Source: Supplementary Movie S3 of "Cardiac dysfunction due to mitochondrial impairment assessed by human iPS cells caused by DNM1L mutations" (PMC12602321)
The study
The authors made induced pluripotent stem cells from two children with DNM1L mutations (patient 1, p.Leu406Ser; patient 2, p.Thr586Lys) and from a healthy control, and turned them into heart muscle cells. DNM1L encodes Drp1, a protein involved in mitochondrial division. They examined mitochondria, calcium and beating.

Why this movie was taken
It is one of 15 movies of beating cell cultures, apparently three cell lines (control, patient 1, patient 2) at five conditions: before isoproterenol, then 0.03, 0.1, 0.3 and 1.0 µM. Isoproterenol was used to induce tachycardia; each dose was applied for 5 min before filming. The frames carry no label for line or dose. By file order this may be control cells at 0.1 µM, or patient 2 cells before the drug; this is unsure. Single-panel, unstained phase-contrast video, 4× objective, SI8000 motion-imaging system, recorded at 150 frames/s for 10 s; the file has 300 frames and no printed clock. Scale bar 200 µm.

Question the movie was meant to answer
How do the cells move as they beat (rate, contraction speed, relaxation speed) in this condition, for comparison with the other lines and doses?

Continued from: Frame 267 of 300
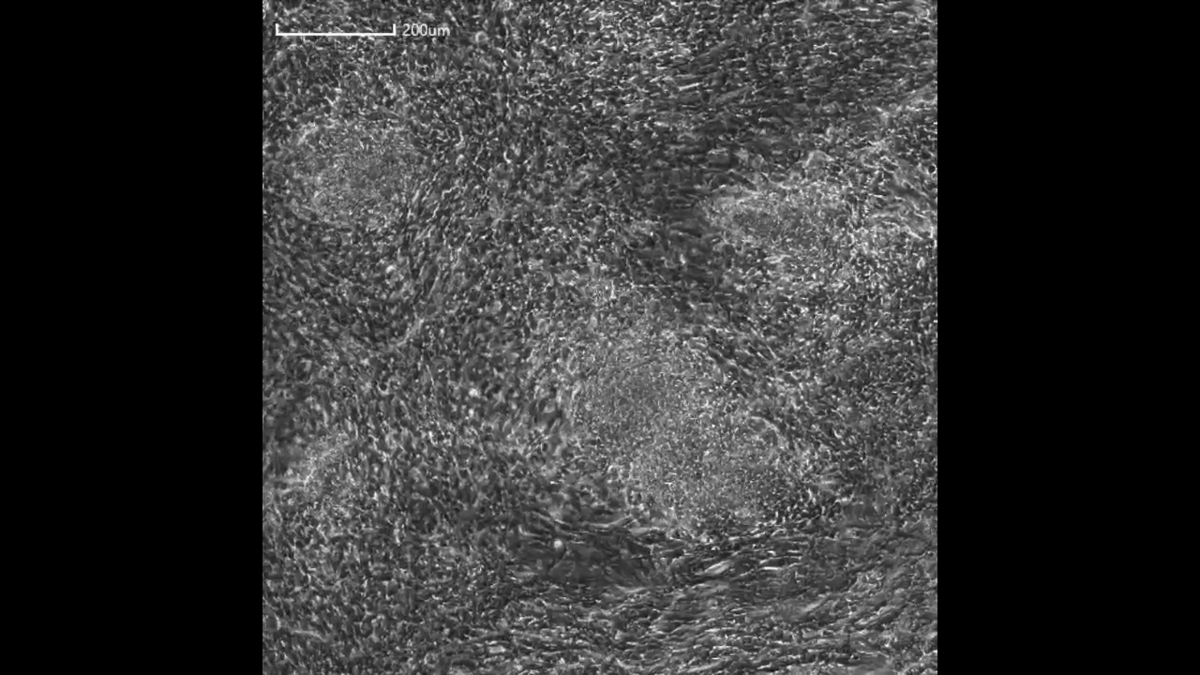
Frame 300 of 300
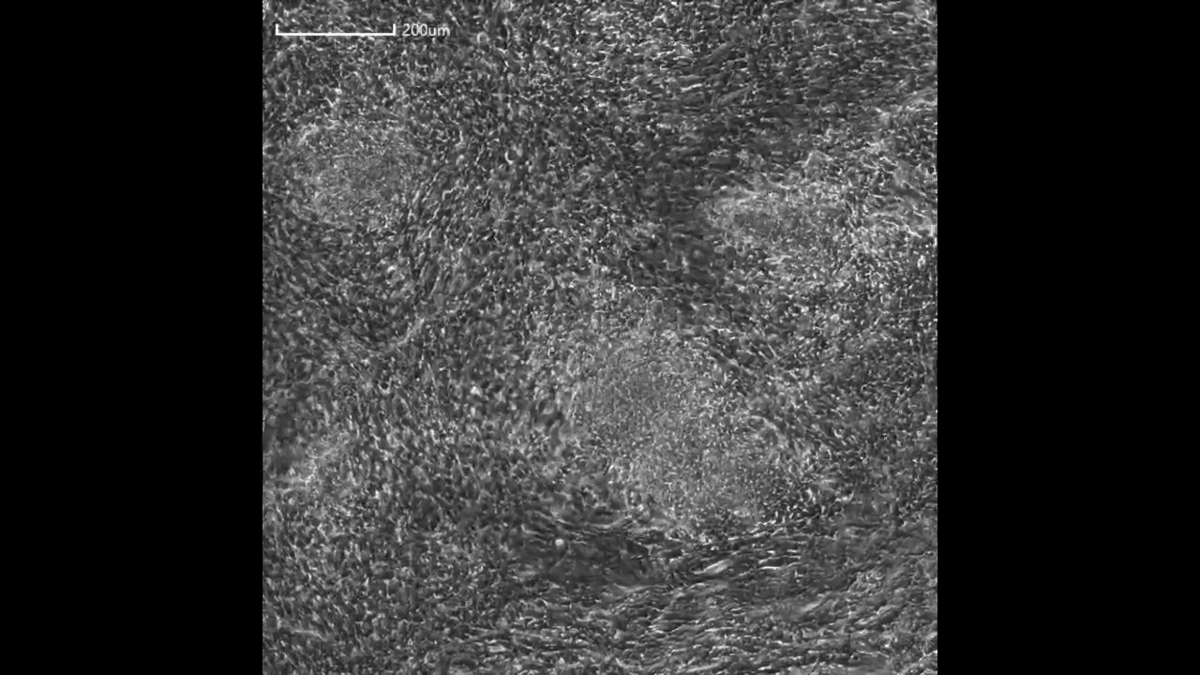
The sheet ends the film relaxing from one more beat of the same rhythm. Contractions begin near frames 271, 283 and 296. Cells around the central cluster are on their way back at frame 287, near rest by about 290 and still through 294. They are drawn in again at 296, peak at 298 and are already returning at frame 300, where about 60–70% of the displacement remains. The difference from frame 267 is therefore beat phase, not lasting contracture.

These onsets again lie about 12.7 frames apart, so the rate stays near 142 beats/min on the 10 s assumption. All three contractions reach about 6.5 µm, so no alternation is visible up to the end.

Calcium release and clearance probably cycle stably. Since the same sheet beats about 49 and 53 times per minute in Movies S1 and S2, isoproterenol is the likelier reason for the fast rate than intrinsically fast pacing. Neither the cell line nor any effect of Drp1 can be read from this film alone.

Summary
Heart muscle cells in this sheet contract and relax in a fast, regular rhythm. In such cells generally, an action potential admits calcium, the sarcoplasmic reticulum releases more, and myosin shortens the sarcomeres. Calcium removal and elastic recoil then restore length. Only movement is visible here.

Assuming 300 frames span 10 s, cells beside the two large clusters are displaced by about 5 µm at frame 4 (0.1 s), peak at about 7 µm at frames 5–6, are already returning at frame 7 and are back by frame 11 (0.35 s). There are 24 contractions, evenly spaced at 12.7 frames (0.42 s). Each takes a little over 0.2 s, followed by a slightly shorter rest, and the film ends with the last one relaxing. Resting positions at frames 63, 114, 165, 216 and 267 agree to within a micrometre, so the cells relengthen without accumulating shortening. Excitation, calcium removal and ATP supply evidently sustain this rate throughout the film.

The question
This movie answers much of the question for one condition. The rate is about 142 beats/min if the 10 s assumption holds, with intervals varying by about a tenth of a frame. Shortening is faster than relaxation: overlaying the beats gives about 0.06 s against 0.10 s (10–90%), with peak regional speeds near 110 and 65 µm/s. These values come from a compressed video at 30 frames/s, so the 150 frames/s recording is needed for exact speeds. The contraction that begins near frame 16 falls in a frozen, smeared stretch and should not be used.

The same field appears in Movies S1, S2, S4 and S5, beating at about 49, 53, 137 and 120 per minute, whereas S6 shows another culture. With the stated order of conditions, this film is therefore most likely the 0.1 µM isoproterenol step of the first culture, not an untreated one. Nothing in the film names the cell line, so it cannot identify a Drp1 effect.

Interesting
1. Movement converges on the edges of both large clusters, while their cores, most of the left margin and the aligned cells along the lower edge move only 1–2 µm. Motion fades roughly 100 µm below the round cell. The still areas may be thick, stiff or non-muscle tissue. The pattern is fairly certain, its cause is not. Troponin T and vimentin staining with traction-force imaging would test this.

2. The rate jumps from 53 to 142 beats/min between S2 and this film, and the rhythm is strikingly even. Isoproterenol could have sped one pacemaker, recruited a faster one or set up a re-entrant wave; I cannot choose. Published conduction of about 0.2 m/s in such sheets (PMC7511828) would cross this field in some 6 ms, too quickly to see here. Wide-field voltage imaging would reveal a focal source or a circuit. If it is focal, If-channel block with ivabradine could test the pacing current.

3. Successive beats show no alternation in extent, and cells relengthen fully although rest fills less than half the cycle. Calcium handling may therefore have reserve at this rate. Some cells left of the central cluster return later than the rest, by roughly 0.03–0.06 s, and along a curved path, which could be towing by neighbours or slower local relaxation. Simultaneous calcium and motion imaging during progressively faster pacing, with and without SERCA inhibition, would test both points.

